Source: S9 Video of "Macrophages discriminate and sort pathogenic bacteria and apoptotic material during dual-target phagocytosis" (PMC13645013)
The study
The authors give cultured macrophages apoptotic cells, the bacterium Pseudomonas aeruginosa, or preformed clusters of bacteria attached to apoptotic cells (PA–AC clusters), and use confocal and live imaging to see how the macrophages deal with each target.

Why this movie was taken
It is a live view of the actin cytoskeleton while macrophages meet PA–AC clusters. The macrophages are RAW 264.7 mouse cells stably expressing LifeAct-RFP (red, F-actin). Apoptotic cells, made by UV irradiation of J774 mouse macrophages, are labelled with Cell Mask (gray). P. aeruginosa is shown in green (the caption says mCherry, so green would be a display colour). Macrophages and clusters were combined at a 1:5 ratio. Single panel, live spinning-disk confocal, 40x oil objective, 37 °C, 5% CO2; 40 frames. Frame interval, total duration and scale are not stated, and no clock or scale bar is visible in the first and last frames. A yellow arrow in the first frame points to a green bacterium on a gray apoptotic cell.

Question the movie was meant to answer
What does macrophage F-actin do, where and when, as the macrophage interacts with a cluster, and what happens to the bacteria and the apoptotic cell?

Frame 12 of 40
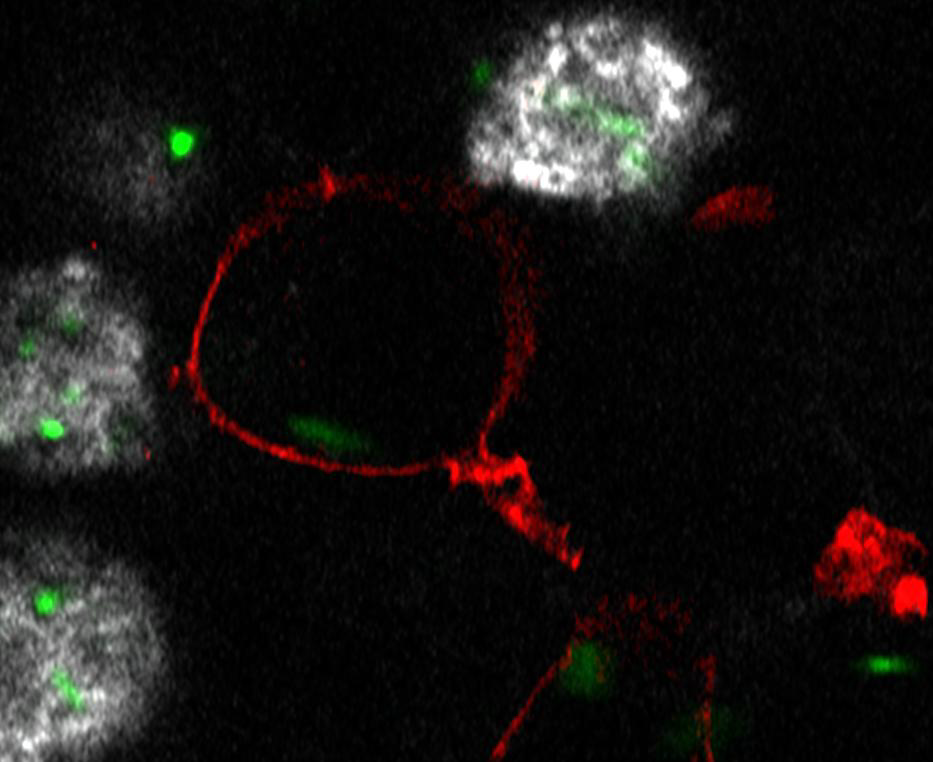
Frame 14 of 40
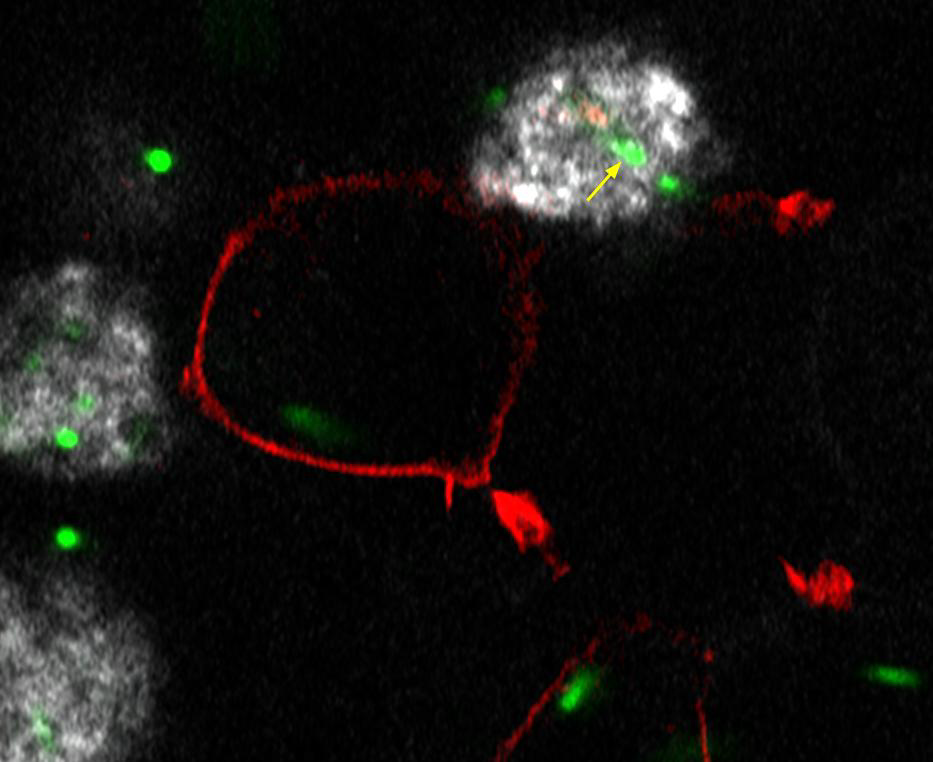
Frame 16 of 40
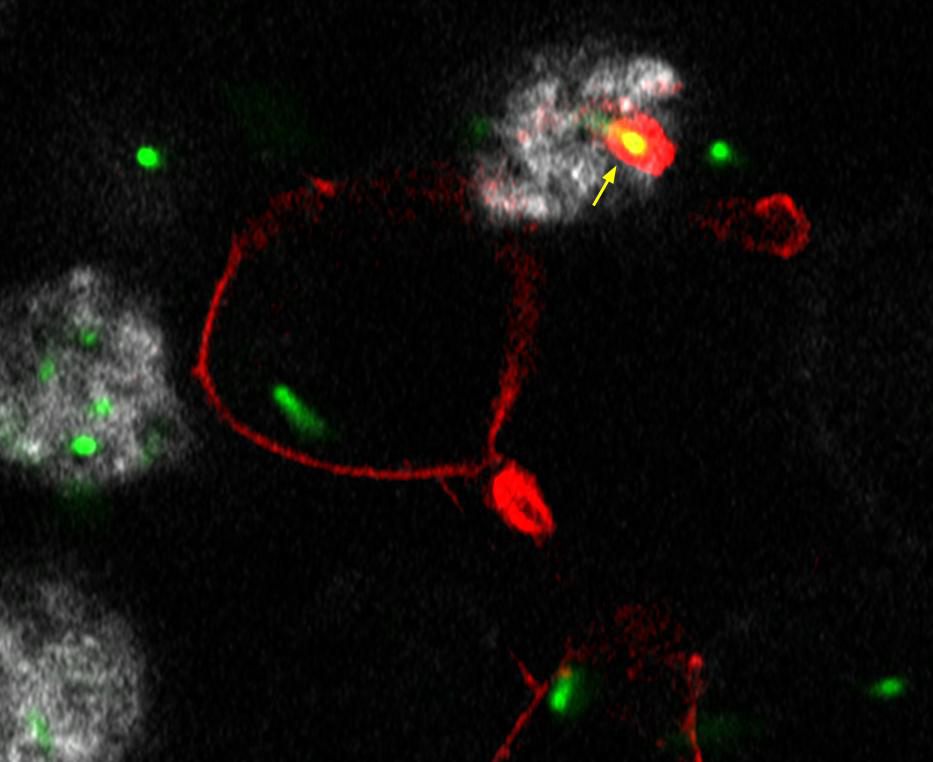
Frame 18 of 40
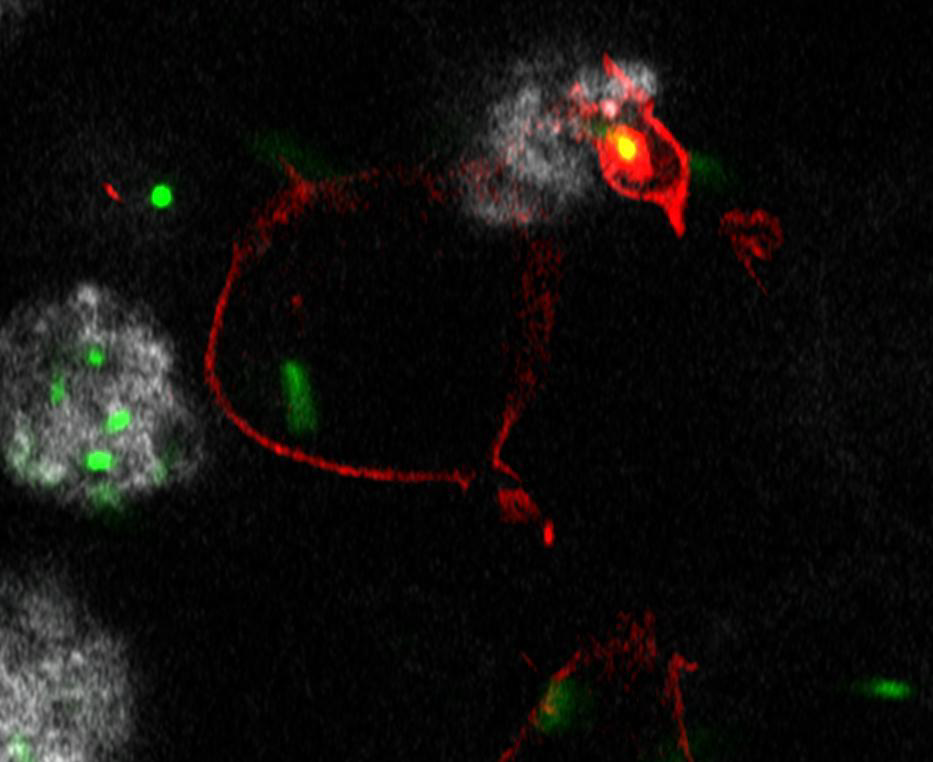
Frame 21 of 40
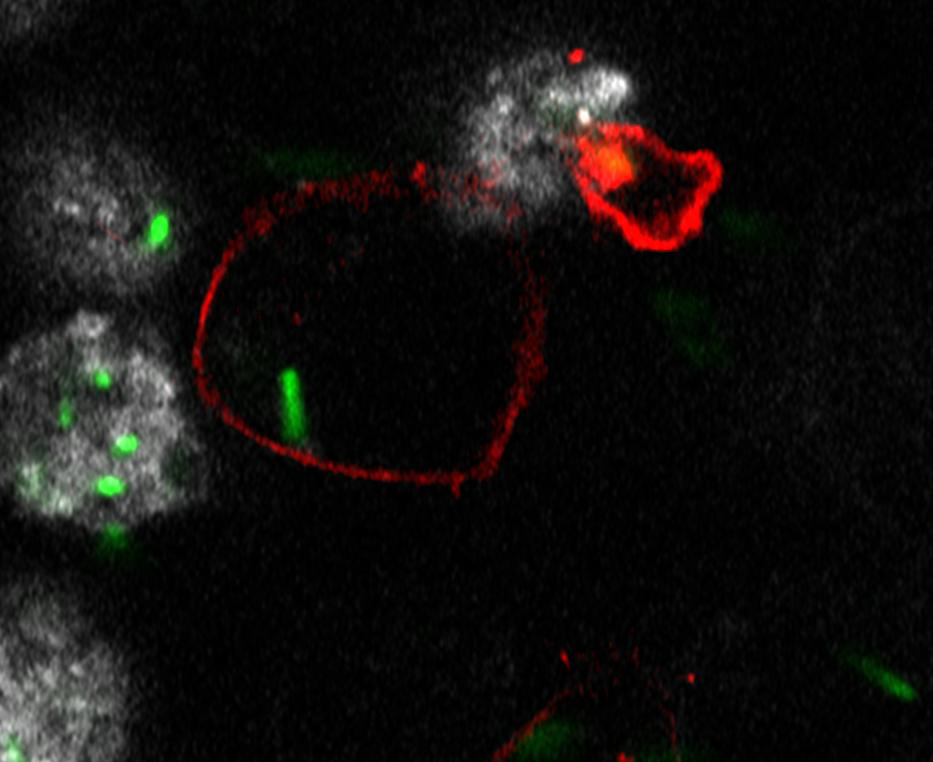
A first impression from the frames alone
Dense F-actin is built on one bacterium while its much larger apoptotic carrier gets only diffuse LifeAct. Seen: a faint LifeAct speckle appears at the bacterium's dim end (12-13), becomes a patch (14), covers half of the rod (15) and forms a collar (16). During the same frames the apoptotic cell touches the central cortex over a broad front and gets no cup. Known: phosphatidylserine and bacterial ligands can both drive cup assembly. Inference: the macrophage reads a cluster ligand by ligand and picks the bacterium off. The actin also spreads from one pole toward the other, which suggests pole-first capture. This is one event in one plane.

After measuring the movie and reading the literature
Macrophage actin sheathes one bacterium on dead cell
In one filmed event, dense actin wraps a single bacterium lodged in a dead cell, and the bacterium ends up inside a macrophage while the dead cell stays outside, which is what the source paper made this movie to show.

The question is whether a macrophage meeting a bacterium lodged in a much larger apoptotic cell builds its actin on the bacterium or on the whole package. Three tests would settle the cause and cannot be run here: volumes of the event, bacteria-free apoptotic cells on film, and blocking of ligands. What follows is one event in one plane.

In that event the actin goes to the bacterium. With the gray carrier signal subtracted, the arrowed rod has no F-actin signal above random positions in the carrier until frame 14. By frame 16 it reads 205, against a random maximum of 48. The signal starts at the dim end and reaches the bright end. Two other bacteria on the same carrier stay near zero, which excludes bleed-through. The central macrophage's cortex is no brighter where it touches the carrier than elsewhere, and no cup rises round the carrier in this plane. The observation is confirmed, with a later onset than first stated.

Several measurements go against a tidy reading. Only 1 of 3 bacteria got actin. The collar grew into a large open ruffle, from about 2,200 to 9,900 pixels. When the rod left at frames 22-24, toward the central macrophage, the dense core stayed behind without it. At frames 25-31 another actin process touched the carrier with no bacterium there. So dense actin is not strictly tied to bacteria, and 'ligand by ligand' is an untested cause.

The dim-to-bright spread is real in the pixels, but the rod is tilted and the carrier's section halves in the same frames. A protrusion arriving from that side would look the same, so pole-first capture is not shown.

In the one comparable live movie, with a membrane marker, a ring forms on one bacterium (110-146) while others on that carrier stay at 4-63. Later, bright membrane also builds along the carrier's side. Two fixed F-actin stacks show local patches and no tight whole-cell cup, by eye.

The source paper already makes the main point. It describes this movie as a protrusion passing through openings in the cluster, a cup forming round a bacterium, ruffling and extraction. It says clusters do not get tight whole-target cups, and counts about 75% of extensions on bacteria despite a 29-fold larger apoptotic surface (S2 Fig). It reports tight cups on apoptotic cells alone, the control that this movie lacks.

What is left is the order of actin along one rod: a detail to watch for, not a finding.

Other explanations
1. Pole-first capture as a real preference (about 10%). For: dim-to-bright order in the profile. Against: n=1; the rod is tilted and its dim end is the end out of focus, so a protrusion arriving from that side gives the same order; the carrier's section changes in the same frames; S8 does not resolve order.
2. A passing ruffle that met the bacterium by chance (about 20%). For: ruffles with no visible target are common here (frames 1-11 lower right; 11-18 and 25-30 right), and 2 of 3 bacteria got none. Against: signal begins on the rod and follows its axis; S8 shows the same kind of ring.
3. A cup round the carrier hidden above or below the plane (about 15%, not exclusive). For: single plane; carrier area halves. Against: the carrier is still outside and round at frame 40, and the paper finds no tight whole-target cups on clusters.
4. Green bleed-through or gray overlap read as red (under 2%). Against: two other bright bacteria read about 0.

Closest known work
Nearest, opened: PMC13645013 (source): same event and conclusion, with counts. Left over: only the direction in which actin spread along one rod.
PMC7841155 (same group, 2021; opened at passages): macrophages given bacteria-laden apoptotic cells, uptake of both measured; the passages read do not describe actin on single bacteria.
PMC7416115 (opened at passages): Dictyostelium cups and rod-shaped bacteria; shape affects engulfment; no apoptotic carrier.
PMC5158079 (abstract only): P. aeruginosa on extruded apoptotic cells taken up by epithelium through efferocytosis.
PMC3022012 (abstract only): RAW 264.7 trogocytosis of antibody-coated B cells; no bacteria.
Papers on pole-first uptake of filamentous bacteria were recalled but not found in three searches nor in a fourth; they stay leads.

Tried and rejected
Bleed-through: rejected, two other bright bacteria read about 0. The frame 12-13 speckle as onset: rejected, random carrier positions reach 14.8 against 10.7; my first draft had called frame 13 clear. Enrichment at the cortex-carrier contact: none. Repeated frames: none. Pole order in S8: not resolved. Speeds: not given, since frame interval and scale are not stated.

